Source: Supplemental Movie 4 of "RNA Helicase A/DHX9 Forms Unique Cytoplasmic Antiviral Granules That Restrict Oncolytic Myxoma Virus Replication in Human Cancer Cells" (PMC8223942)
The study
The authors infect human cancer cell lines with myxoma virus, a poxvirus that replicates in the cytoplasm and is being developed as an oncolytic virus, and test what the cellular RNA helicase DHX9 does during infection.

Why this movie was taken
It is one of a set comparing infected cells without siRNA (Movie 1) with cells given one of four individual DHX9 siRNAs (Movies 2 to 5). Human 786-0 renal carcinoma cells were transfected with the siRNA, and 48 h later exposed for 1 h to vMyx-GFP at a low dose (MOI 0.01), then given fresh medium. Live imaging on an Evos microscope began after 24 h. Single panel: cells in greyscale, GFP in green. GFP is made from a viral synthetic early/late promoter, so it reports viral gene expression in infected cells. 25 frames; frame interval and scale not stated, no clock or scale bar.

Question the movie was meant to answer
In cells treated with this DHX9 siRNA, what happens over time to the number, position and grouping of GFP-positive cells?

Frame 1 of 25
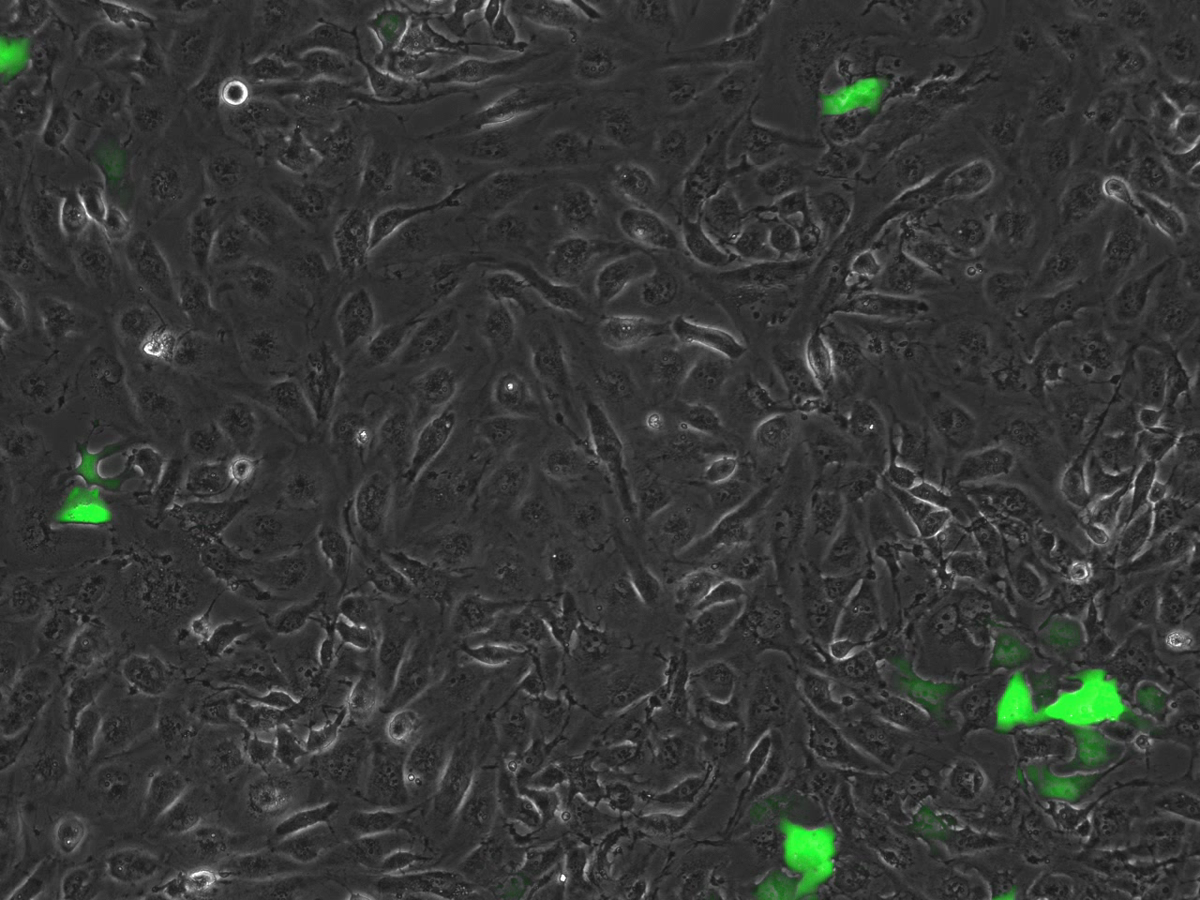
These are 786-0 renal carcinoma cells in a nearly confluent sheet of polygonal and spindle-shaped cells, most depleted, presumably, of the RNA helicase DHX9 by siRNA, though nothing here reports the protein. Myxoma virus brings its own transcription machinery and replicates in the cytoplasm, so GFP driven by its early/late promoter marks cells expressing viral genes. At MOI 0.01 roughly one cell in a hundred should receive input virus; further infections must come largely from progeny virions, and poxviruses typically pass these to nearby cells. The experiment asks whether that spread changes when DHX9 is reduced, which needs the no-siRNA movie for comparison.

After at least a day, infection is focal: a handful of separated sites express GFP, while most of the sheet is negative. In the largest focus, intensely expressing cells are bordered by several much dimmer ones. This gradient fits older infections seeding neighbours that have only begun making GFP, although weaker expression or less permissive cells could look the same. The brightest areas are saturated, so cell borders, and any fusion, cannot be judged. Isolated dim cells elsewhere may be recent or inefficient infections. The sheet remains largely intact, and the few rounded, refractile cells mostly lack GFP, so their rounding cannot be attributed to infection.

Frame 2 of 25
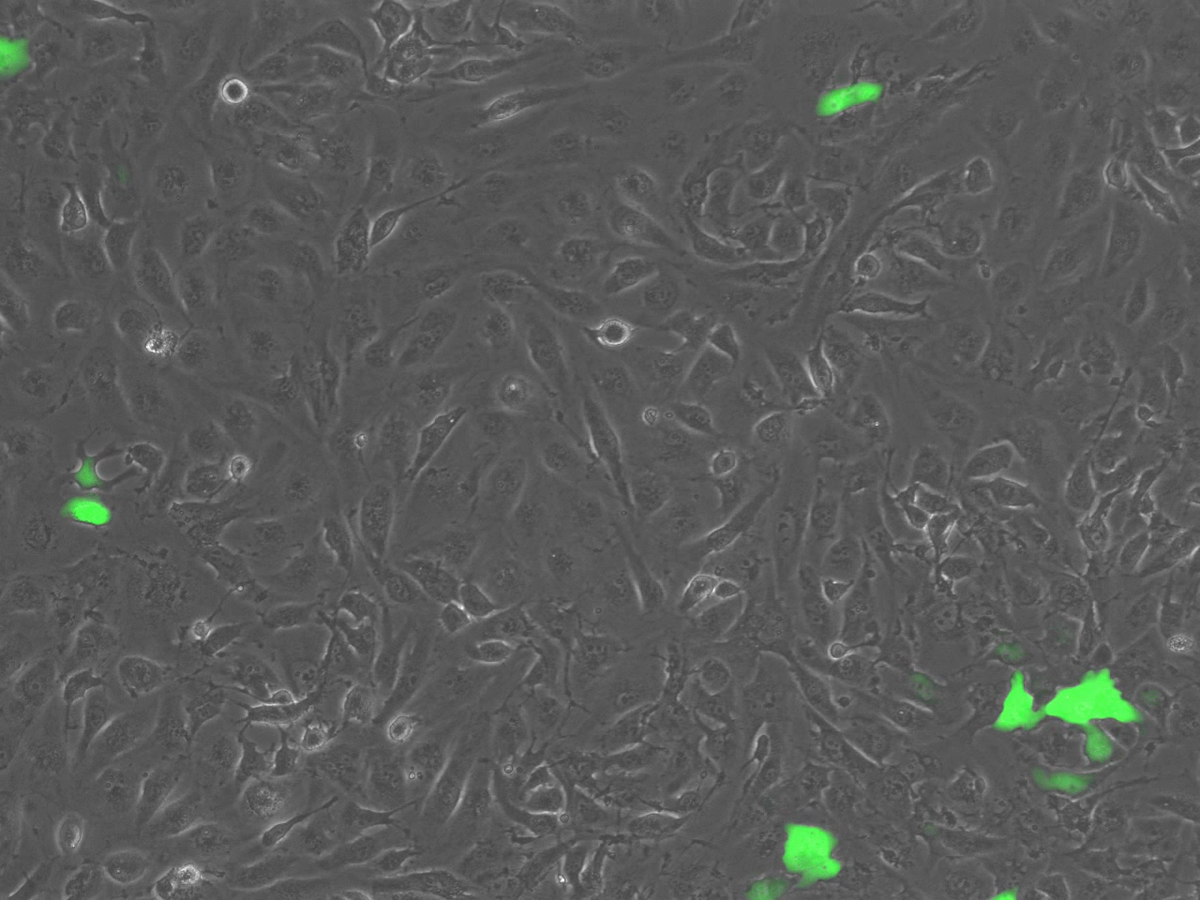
Infection has not visibly spread: viral GFP expression stays at the same separated sites, and no new strongly positive cell has appeared. In the largest focus, the intense cells persist, while the faint cells around them look weaker, reduced mainly to their central regions. The faint isolated cells elsewhere have almost disappeared too. Because the background brightened across the whole field at the same time, this is probably partly a change in exposure or display rather than loss of GFP. Still, these cells gave no sign of ramping up expression, so my suggestion that they are recent infections gains no support yet.

Some infected cells have changed shape: the isolated one near the upper edge has narrowed, and the lower cell of the left-hand pair has contracted into a compact oval. This could be early virus-induced contraction or ordinary motility. GFP-negative cells also shift and reshape, and one near the centre is now rounded, perhaps entering mitosis, so the uninfected sheet remains active.

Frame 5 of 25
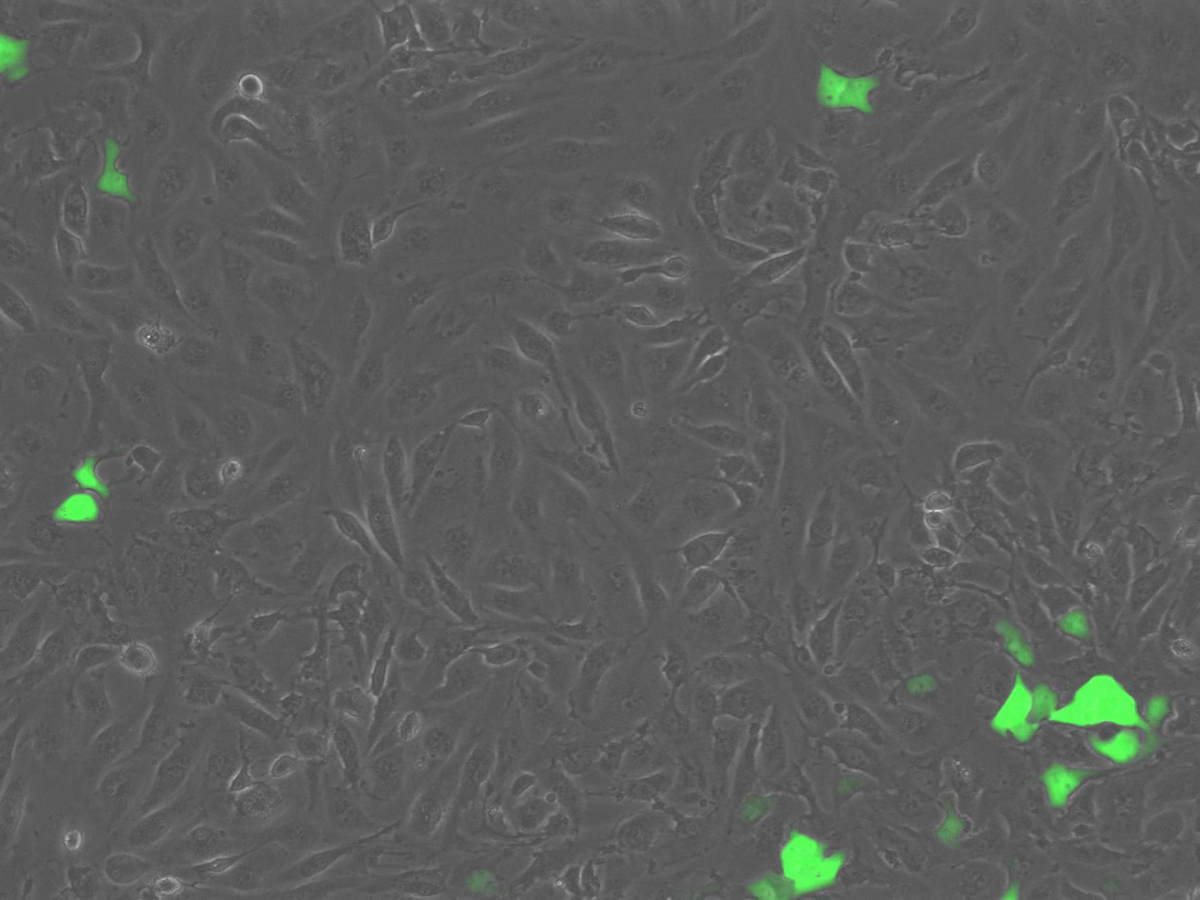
Viral gene expression is building up in cells around the existing foci. In the largest focus, faint neighbours gain GFP: the two cells just below the intense core become strongly positive, and those above and beside it brighten more slowly. Near the lower focus, the dim cells that had dropped from view at frame 2 return and one more faint cell appears. Part of the initial rebound is shared by all dim cells, so it is a display change; afterwards each cell follows its own course on a steady background, which is real expression. Many dim cells seen at the start were therefore early infections. Their clustering suggests progeny virus reaching nearby cells, although some lie a cell or more away from the core, and one dim cell to its left has scarcely changed.

The isolated cell near the upper left, already faint at the start, ramps up strongly without an adjacent infected neighbour, perhaps after delayed input virus or released virions. The left-hand pair and the upper cell have seeded no GFP-positive neighbours yet. That upper cell has spread out again, favouring reversible motility over virus-induced contraction. Above the main focus, a pair of rounded GFP-negative cells is probably a recent division.

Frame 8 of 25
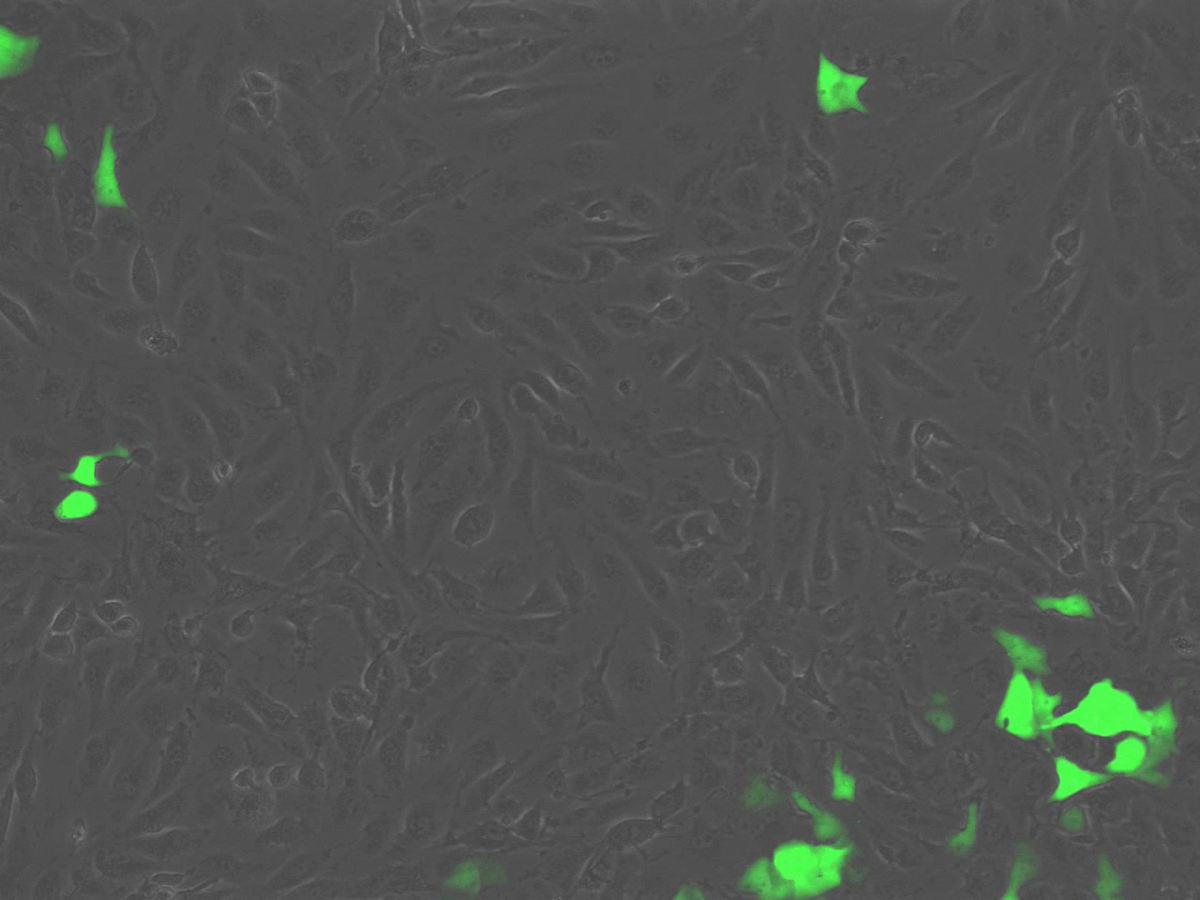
Infection is now spreading mainly by newly expressing cells joining the halos of the two lower-right foci. Around the lower focus, barely detectable cells become clearly GFP-positive and additional faint cells switch on, so its fringe now approaches that of the largest focus. This staggered onset fits progeny virus reaching nearby cells, although gaps between positive cells show that spread is not strictly contact by contact. One cell enclosed by the largest focus remains GFP-negative; it may be uninfected, refractory or still too early to detect.

Near the upper-left isolated cell, a second cell progresses from faint to strong GFP. Because the first was itself only recently expressing, both may share an earlier virus source rather than one having infected the other.

The left-hand pair and upper cell still lack positive neighbours, so foci differ in their yield. Infected cells remain attached and change shape, one above the core elongating markedly, with no obvious lysis. The rounded GFP-negative pair has flattened, supporting division.

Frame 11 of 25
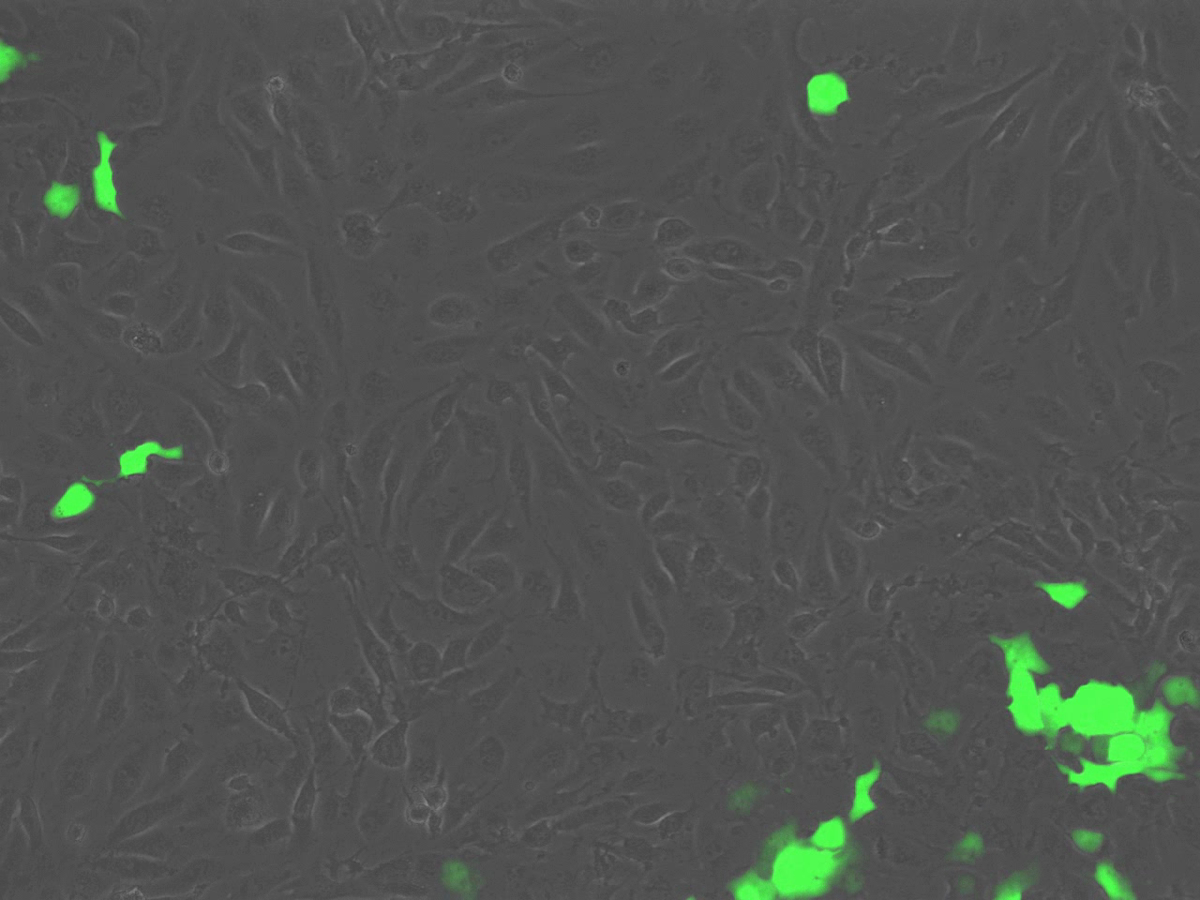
The largest focus is filling in and extending outward as more cells begin viral gene expression. The enclosed cell that had stayed negative now shows weak GFP, so at least part of that gap was probably delayed infection rather than refractoriness, although glow from its saturated neighbours could contribute. Cells on the focus's outer right flank go from barely detectable to clearly positive, and halo cells around the lower focus also brighten. Progeny virus from the cores remains the likeliest source.

Not every dim cell progresses: the isolated one left of the main focus and two near the lower focus stay faint, perhaps because infection is slow or restricted.

The upper infected cell rounds up and stays rounded without dividing, now favouring cytopathic contraction over the reversible motility I suggested, though arrested mitosis is possible. The left-hand pair pulls apart, leaving a thin strand, and the smaller upper-left cell migrates. Infected cells are therefore still motile and might carry virus elsewhere, though nothing here tracks virions, and the pair and upper cell still have no GFP-positive neighbours.

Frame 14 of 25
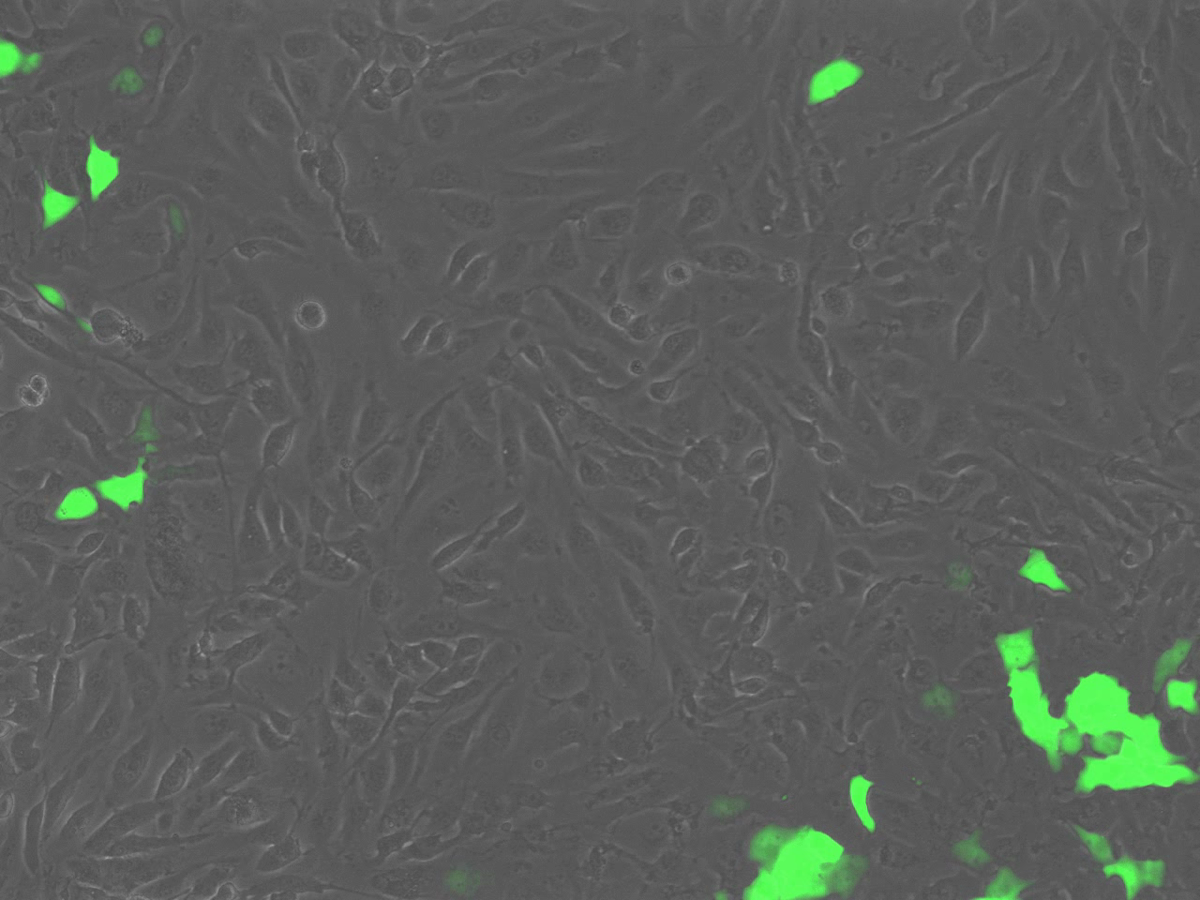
A new round of infection is starting on the left side of the sheet, where several cells begin expressing viral GFP near older positive cells. Two faint cells appear near the infected cell at the upper-left edge, and another lies below the upper-left pair, where a further cell goes from undetectable to strong. The left-hand pair gains its first weakly positive neighbour, so its apparent failure to seed infection was probably delay. Progeny virus is the likeliest source, though late-starting input infections remain possible.

In the largest focus, enclosed cells and the right flank keep gaining GFP, and a faint cell newly appears left of the elongated positive cell above it. The upper arm separates from the core, showing that infected cells still move or contract. Of the dim cells, the isolated one left of the main focus and the one just beside the lower focus stay faint, while the outlying one farther left of the lower focus loses about half its signal. That decline without visible lysis suggests an infection that is failing rather than merely slow.

The upper infected cell elongates again, so its rounding was not the lasting cytopathic contraction I favoured; it still has no positive neighbours. Near the left edge, a rounded GFP-negative cell becomes a doublet, probably dividing.

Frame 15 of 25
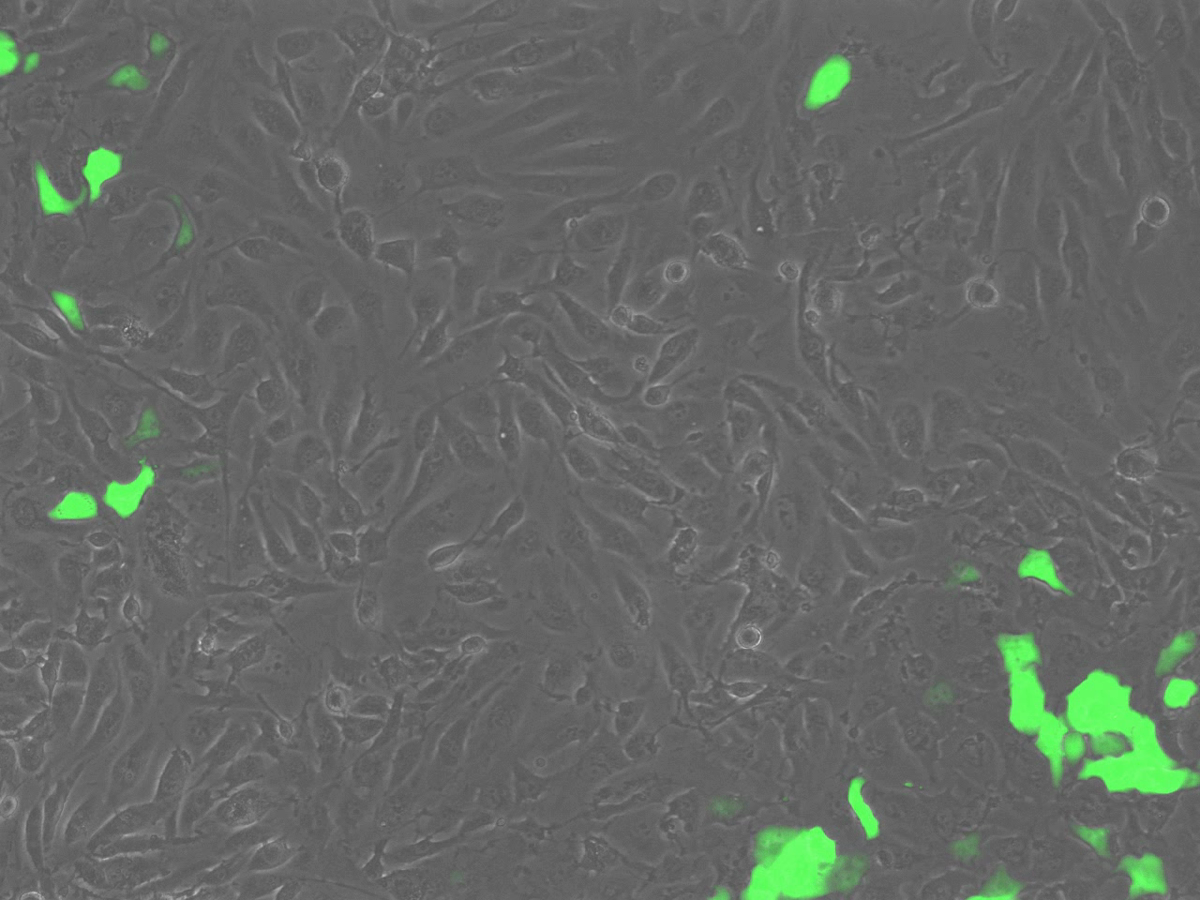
The secondary infections on the left side are now ramping up viral gene expression, while the large lower-right foci change little. The two faint cells near the upper-left edge brighten, as does the cell below the upper-left pair, which also bends into a crescent. The strongly positive cell further down enlarges and brightens. Beside the left-hand pair, a second weakly positive neighbour becomes clear, supporting delayed seeding from that pair. These gains come while the whole field lightens and the steady dim cells elsewhere lose signal, so they reflect progressing infection rather than a display change.

Near the main focus, the faint cell left of the elongated positive cell also brightens. The long-dim cell below it weakens along with the other dim cells, so this frame says little about it. The outlying cell left of the lower focus drops furthest, to almost nothing, which continues its earlier decline.

Among GFP-negative cells, the left-edge doublet and another round cell on the left are no longer refractile, probably having flattened after division. Several others now stand out as round, suggesting that the uninfected sheet keeps proliferating, although returning phase contrast makes some of these cells merely easier to see.

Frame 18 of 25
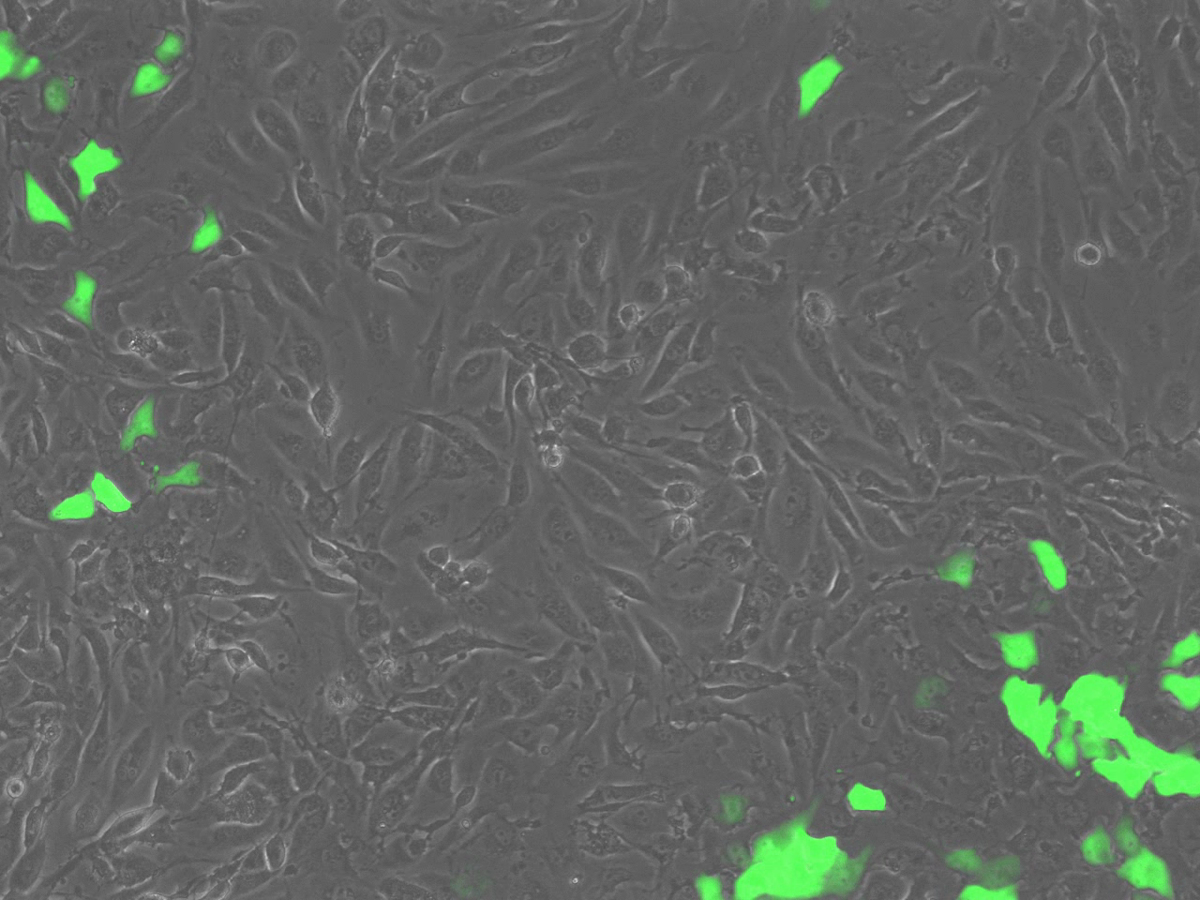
The second round of infection on the left side is maturing, so this part of the sheet is becoming a loose cluster of strong expressers. The two cells near the upper-left edge go from dim to strong, the crescent-shaped cell rapidly brightens as it compacts, and both neighbours of the left-hand pair keep gaining GFP. Between the edge cells and the upper-left pair, another cell switches on late in the interval. This staggered onset supports progeny virus spreading over short distances, not always between touching cells.

The left-hand pair has rejoined, and an infected cell above the lower focus shortens from a ribbon to a compact block; in the main focus, the upper arm splits, showing that its cells had not all fused. None visibly lyses.

The faint cell left of the elongated one clearly brightens, and another faint cell appears between the elongated cell and the upper arm. The dim cell beside the lower focus also gains GFP, so its infection was slow rather than blocked. The long-dim cell left of the main focus only partly recovers its earlier level, which still fits restriction, and the faded outlying cell left of the lower focus does not recover. A faint signal at the top edge could be the upper cell's first positive neighbour, but needs confirmation.

